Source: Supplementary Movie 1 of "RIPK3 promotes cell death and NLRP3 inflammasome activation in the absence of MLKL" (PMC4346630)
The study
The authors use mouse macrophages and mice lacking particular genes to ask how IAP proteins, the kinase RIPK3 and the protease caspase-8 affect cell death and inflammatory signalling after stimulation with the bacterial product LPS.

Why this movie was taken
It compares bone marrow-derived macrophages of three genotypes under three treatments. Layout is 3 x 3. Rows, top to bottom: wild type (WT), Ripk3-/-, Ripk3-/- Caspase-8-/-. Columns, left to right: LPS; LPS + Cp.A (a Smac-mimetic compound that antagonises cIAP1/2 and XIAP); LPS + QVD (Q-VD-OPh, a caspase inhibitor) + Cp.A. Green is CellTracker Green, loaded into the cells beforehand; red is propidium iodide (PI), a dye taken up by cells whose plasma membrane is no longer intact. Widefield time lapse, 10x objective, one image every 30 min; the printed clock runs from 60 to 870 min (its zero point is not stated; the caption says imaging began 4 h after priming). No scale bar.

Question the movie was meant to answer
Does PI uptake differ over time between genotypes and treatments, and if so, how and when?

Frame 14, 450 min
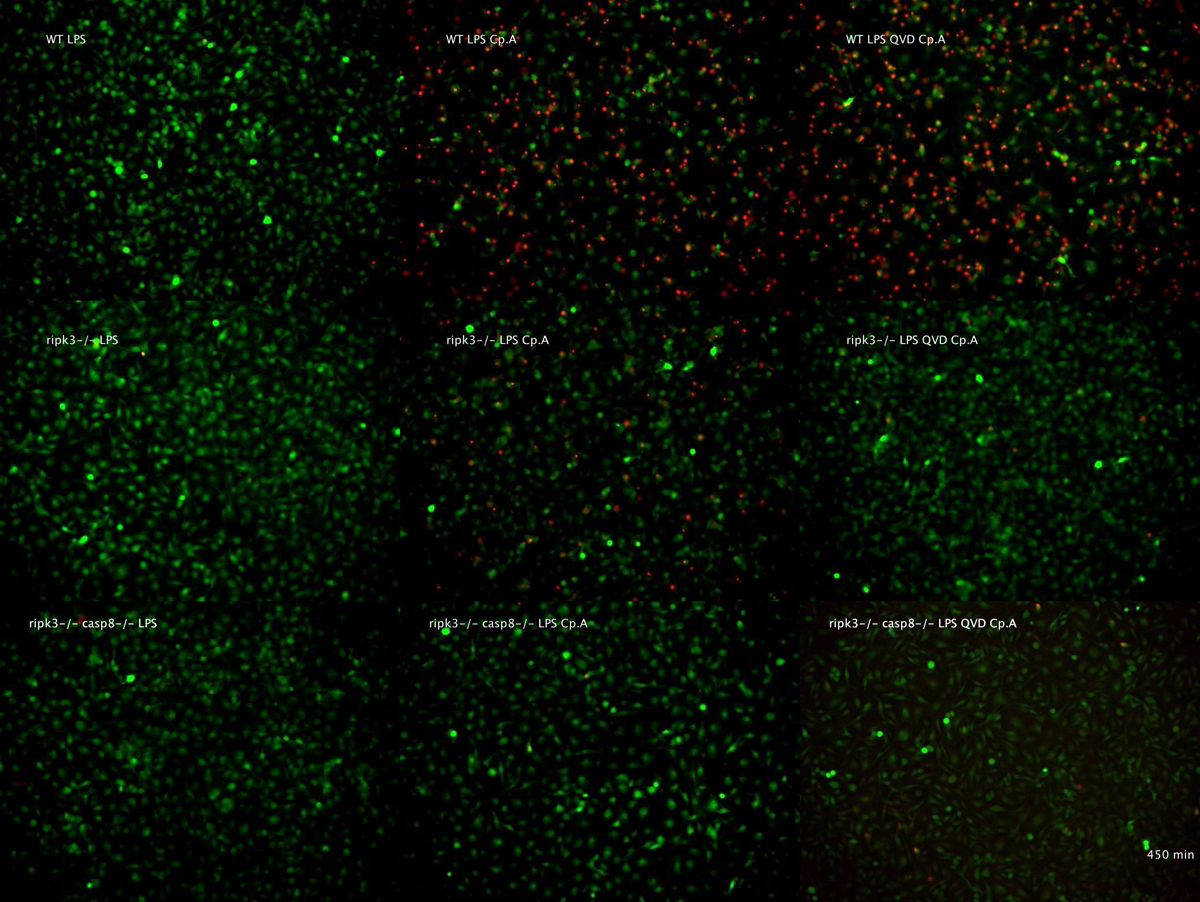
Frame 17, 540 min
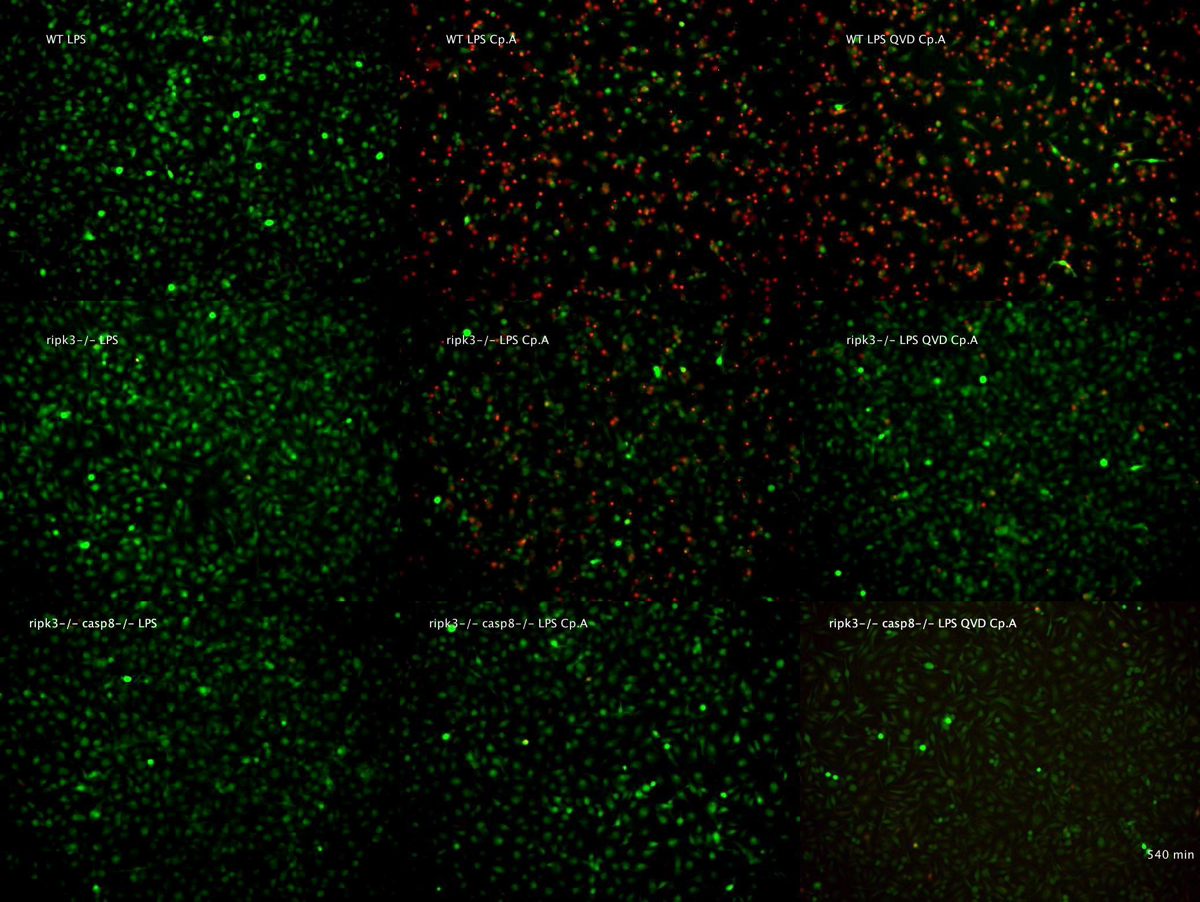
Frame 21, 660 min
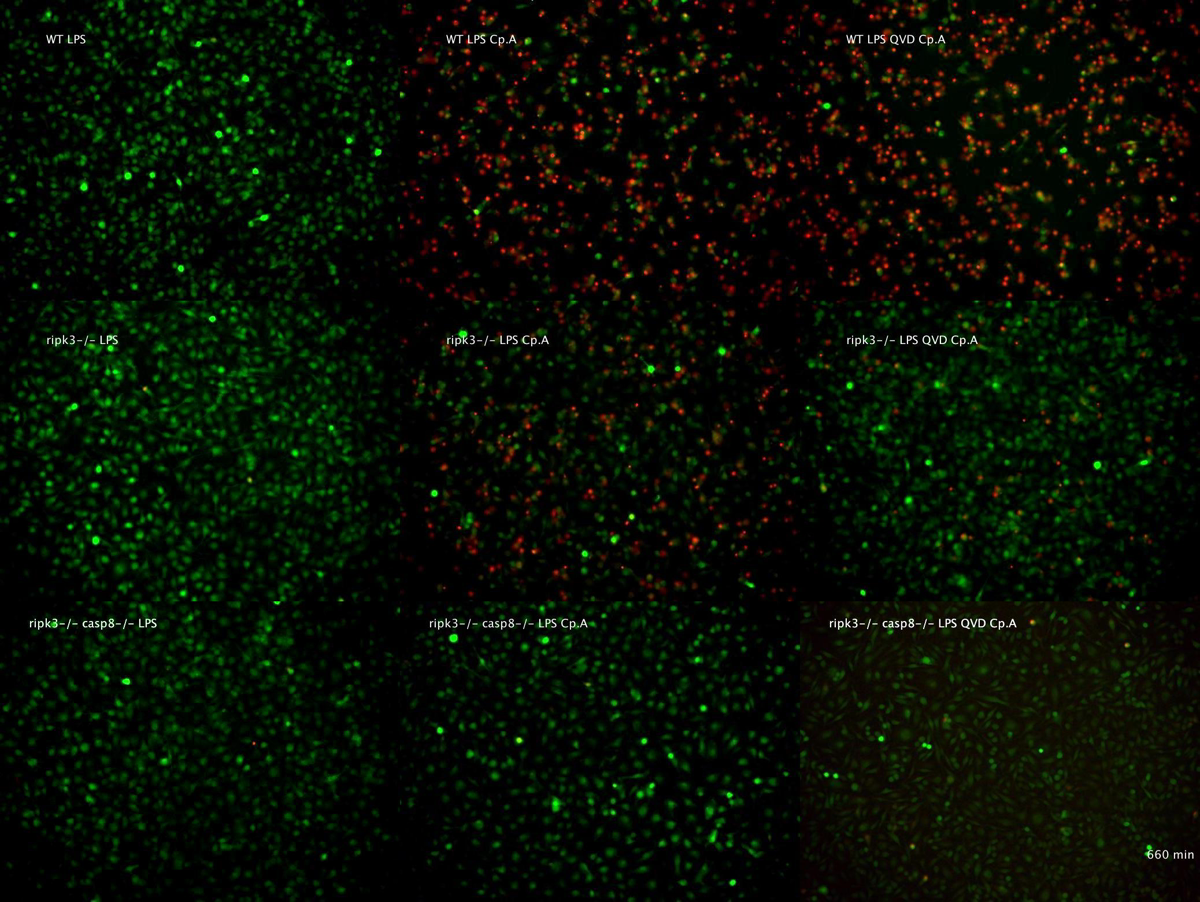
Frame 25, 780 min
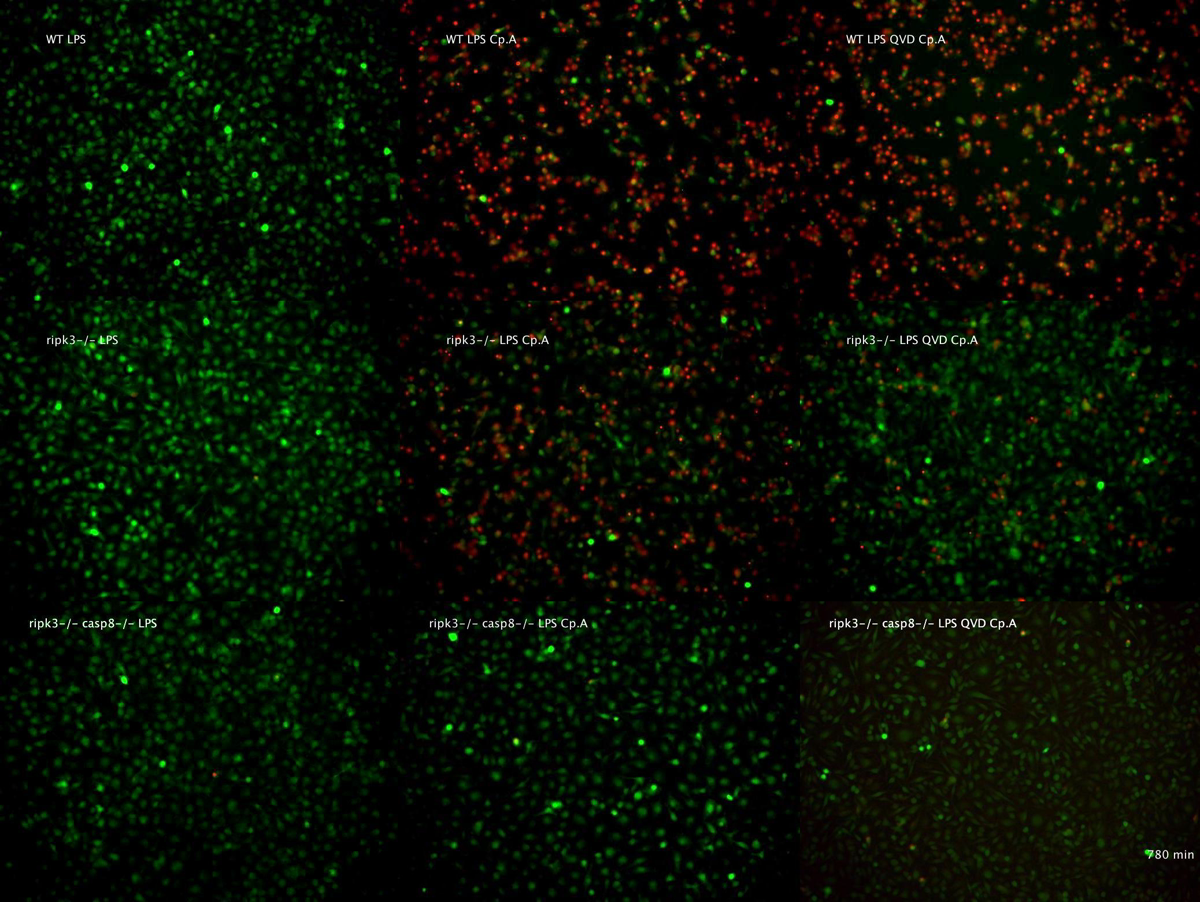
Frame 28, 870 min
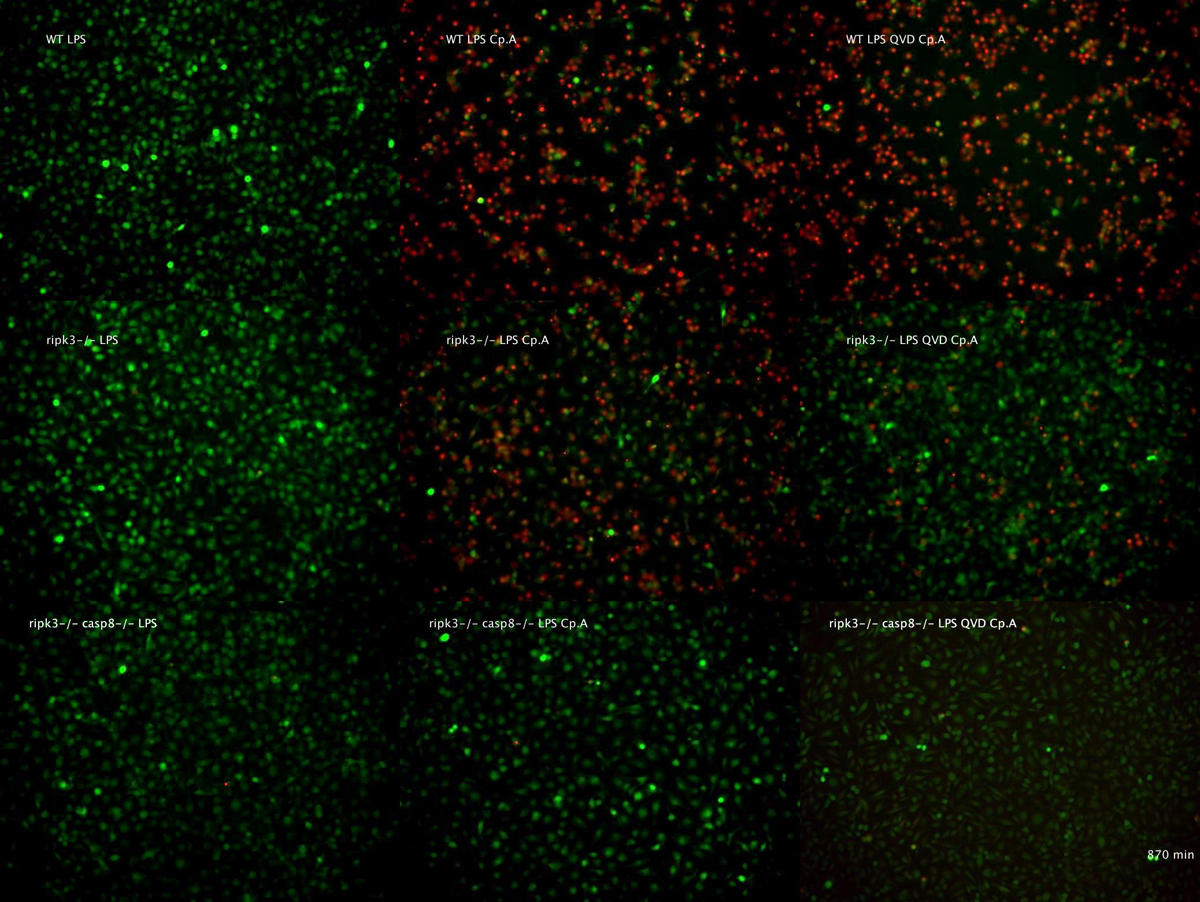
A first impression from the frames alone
The caspase-8-dependent leak under QVD slows down instead of accelerating. The noted counts are about 3% PI-positive at 450 min, 7% at 540, 15% at 660, 19% at 780 and 21% at 870. The share of intact cells rupturing therefore peaks around 540-660 min and then falls, while Ripk3-/- cells on Cp.A alone keep rupturing at an undiminished rate. If QVD were simply wearing off, the leak should speed up. Slowing suggests a limited susceptible subset, for example cells with caspase-8 already active or with poor drug uptake, or a time-limited death signal. Double-knockout cells on the same drugs do not show it, so caspase-8 probably matters, through residual activity or as a scaffold. Caution: the numbers are small, there is one field, and softer late focus could hide dim nuclei.

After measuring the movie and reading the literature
Late cell death count flattens; cause unclear
In one well of RIPK3-lacking macrophages given a caspase inhibitor, the number of dye-positive dead cells rises late and then flattens, but the movie cannot show whether cells stop bursting or burst cells simply move, fade or overlap.

What cannot be decided comes first: this movie cannot tell whether Ripk3-/- cells under QVD rupture less often late on, or whether ruptured nuclei are lost from the count. There is one well, one field and one frame per 30 min, and stained nuclei move.

Macrophages without RIPK3 cannot undergo necroptosis, so blocking caspases should protect them from LPS plus an IAP antagonist. Protection is incomplete in this well. From about 450 min nuclei become PI-positive, rising 7, 26, 66, 95, 104 by 870 min among roughly 600 green objects. Ripk3-/- cells on LPS alone stay at 2-3, and the double-knockout well on the same drugs does not rise. That fits a need for caspase-8, though only one well of each was seen and mechanism is untested.

The first reader's flattening is also there as a net count: 20, 14.5 and 6 per h in the last three windows, or 3.5, 2.7 and 1.15% of intact cells per h. Ripk3-/- cells on Cp.A alone hold at 27 per h over this time, but had already dropped from 47, so an early surge then a slower phase is not peculiar to QVD. The slowdown depends on the method. Curvature is significant from frame 17 but not from frame 19 or 21, high-flux nuclei keep rising at 10 per h, and one quadrant made half the peak. Focus explains only 4-6%.

I then counted newly appearing nuclei that persisted: 27, 29 and 13 in 4, 4 and 2 steps. They do not fall, whereas WT Cp.A falls 54, 46, 14. This suggests continuing rupture, with nuclei lost at the other end; close-ups show a few shrinking or merging into green clusters. However, a simulation with no true loss and 10% of nuclei jumping gives losses rising 6, 10, 13 per h, close to the observed 6.5, 11.5, 16.7. Loss or clearance is therefore not shown, and my earlier stronger claim of artefact is withdrawn.

Movie 2 does not repeat the leak (0 of 1): flat until a display change in the last frame.

The paper says double knockouts mirror Ripk3-/- cells under QVD. Its curve is flat but ends at 540 min with 10 uM QVD; its 14 h still shows the red cells uncounted, and 24 h IL-1beta is slightly above zero. The slowdown is not reported. Fractional killing by time-limited caspase-8 activity is known in HeLa cells, so even a true slowdown would be a modest, expected case.

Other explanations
1. Truly falling rupture rate (limited susceptible subset or time-limited signal). For: net rate 20.0, 14.5, 6.0 per h; hazard 3.5, 2.7, 1.15% per h. Against: apparent new nuclei do not fall; curvature not significant from frame 19 or 21; high-flux count steady. About 0.35.
2. Small-number or sampling fluctuation: last window is three intervals, one quadrant made half the peak. About 0.1 alone.
3. Focus or merging. For: green contrast 0.366 to 0.312, red FWHM 4.4 to 4.9 px. Against: blur test removes 4-6%. About 0.05 alone, contributory.
4. QVD wearing off: no acceleration after 540 min seen in net counts, apparent gains, area or flux. Not excluded as the origin of the delayed leak.
5. Origin of the leak: residual caspase-8 activity, caspase-8 scaffold, or off-target toxicity. 0 rise in 1 of 1 double-knockout well on the same drugs favours a caspase-8 requirement, but that panel has a brighter background and no replicate. Activity versus scaffold is untested here.

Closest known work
PMC4346630 (source, opened): same cells and drugs; a small late leak is visible at 14-24 h, no curve beyond 540 min. PMC4461398 (opened, nearest for the idea): TRAIL-treated HeLa cells; caspase-8 activation in survivors falls back by 4-8 h without crossing a death threshold, so only a fraction dies. Same: limited killing by a time-limited caspase-8 signal. Different: cell type, stimulus, no QVD, no RIPK3 loss. PMC6779275 and PMC4480782 (search openings only): heterogeneous caspase-8 platform assembly; caspase-8 scaffold in TLR3-driven inflammasome activation. Eight searches found no report of slowing PI uptake in Ripk3-/- macrophages under QVD. Left as new: only an unreplicated net-count flattening in one well.

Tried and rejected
Ungated low-threshold red counts: bleed-through and JPEG noise. Nearest-neighbour onset tracks: fragmented, missed moving bright nuclei, excess onsets in the last two frames. Gain/loss balance of a check: my first draft used it to call the plateau an artefact; its last step used one-frame matching and inflated losses, and a no-loss simulation with moving nuclei gives a similar rise in losses, so that claim is withdrawn. Drift (0.4 px or less per frame where printed) and focus as sole causes: rejected. Not possible here: replicate wells, dense-interval tracking, caspase reporter, QVD re-addition, catalytically dead caspase-8.

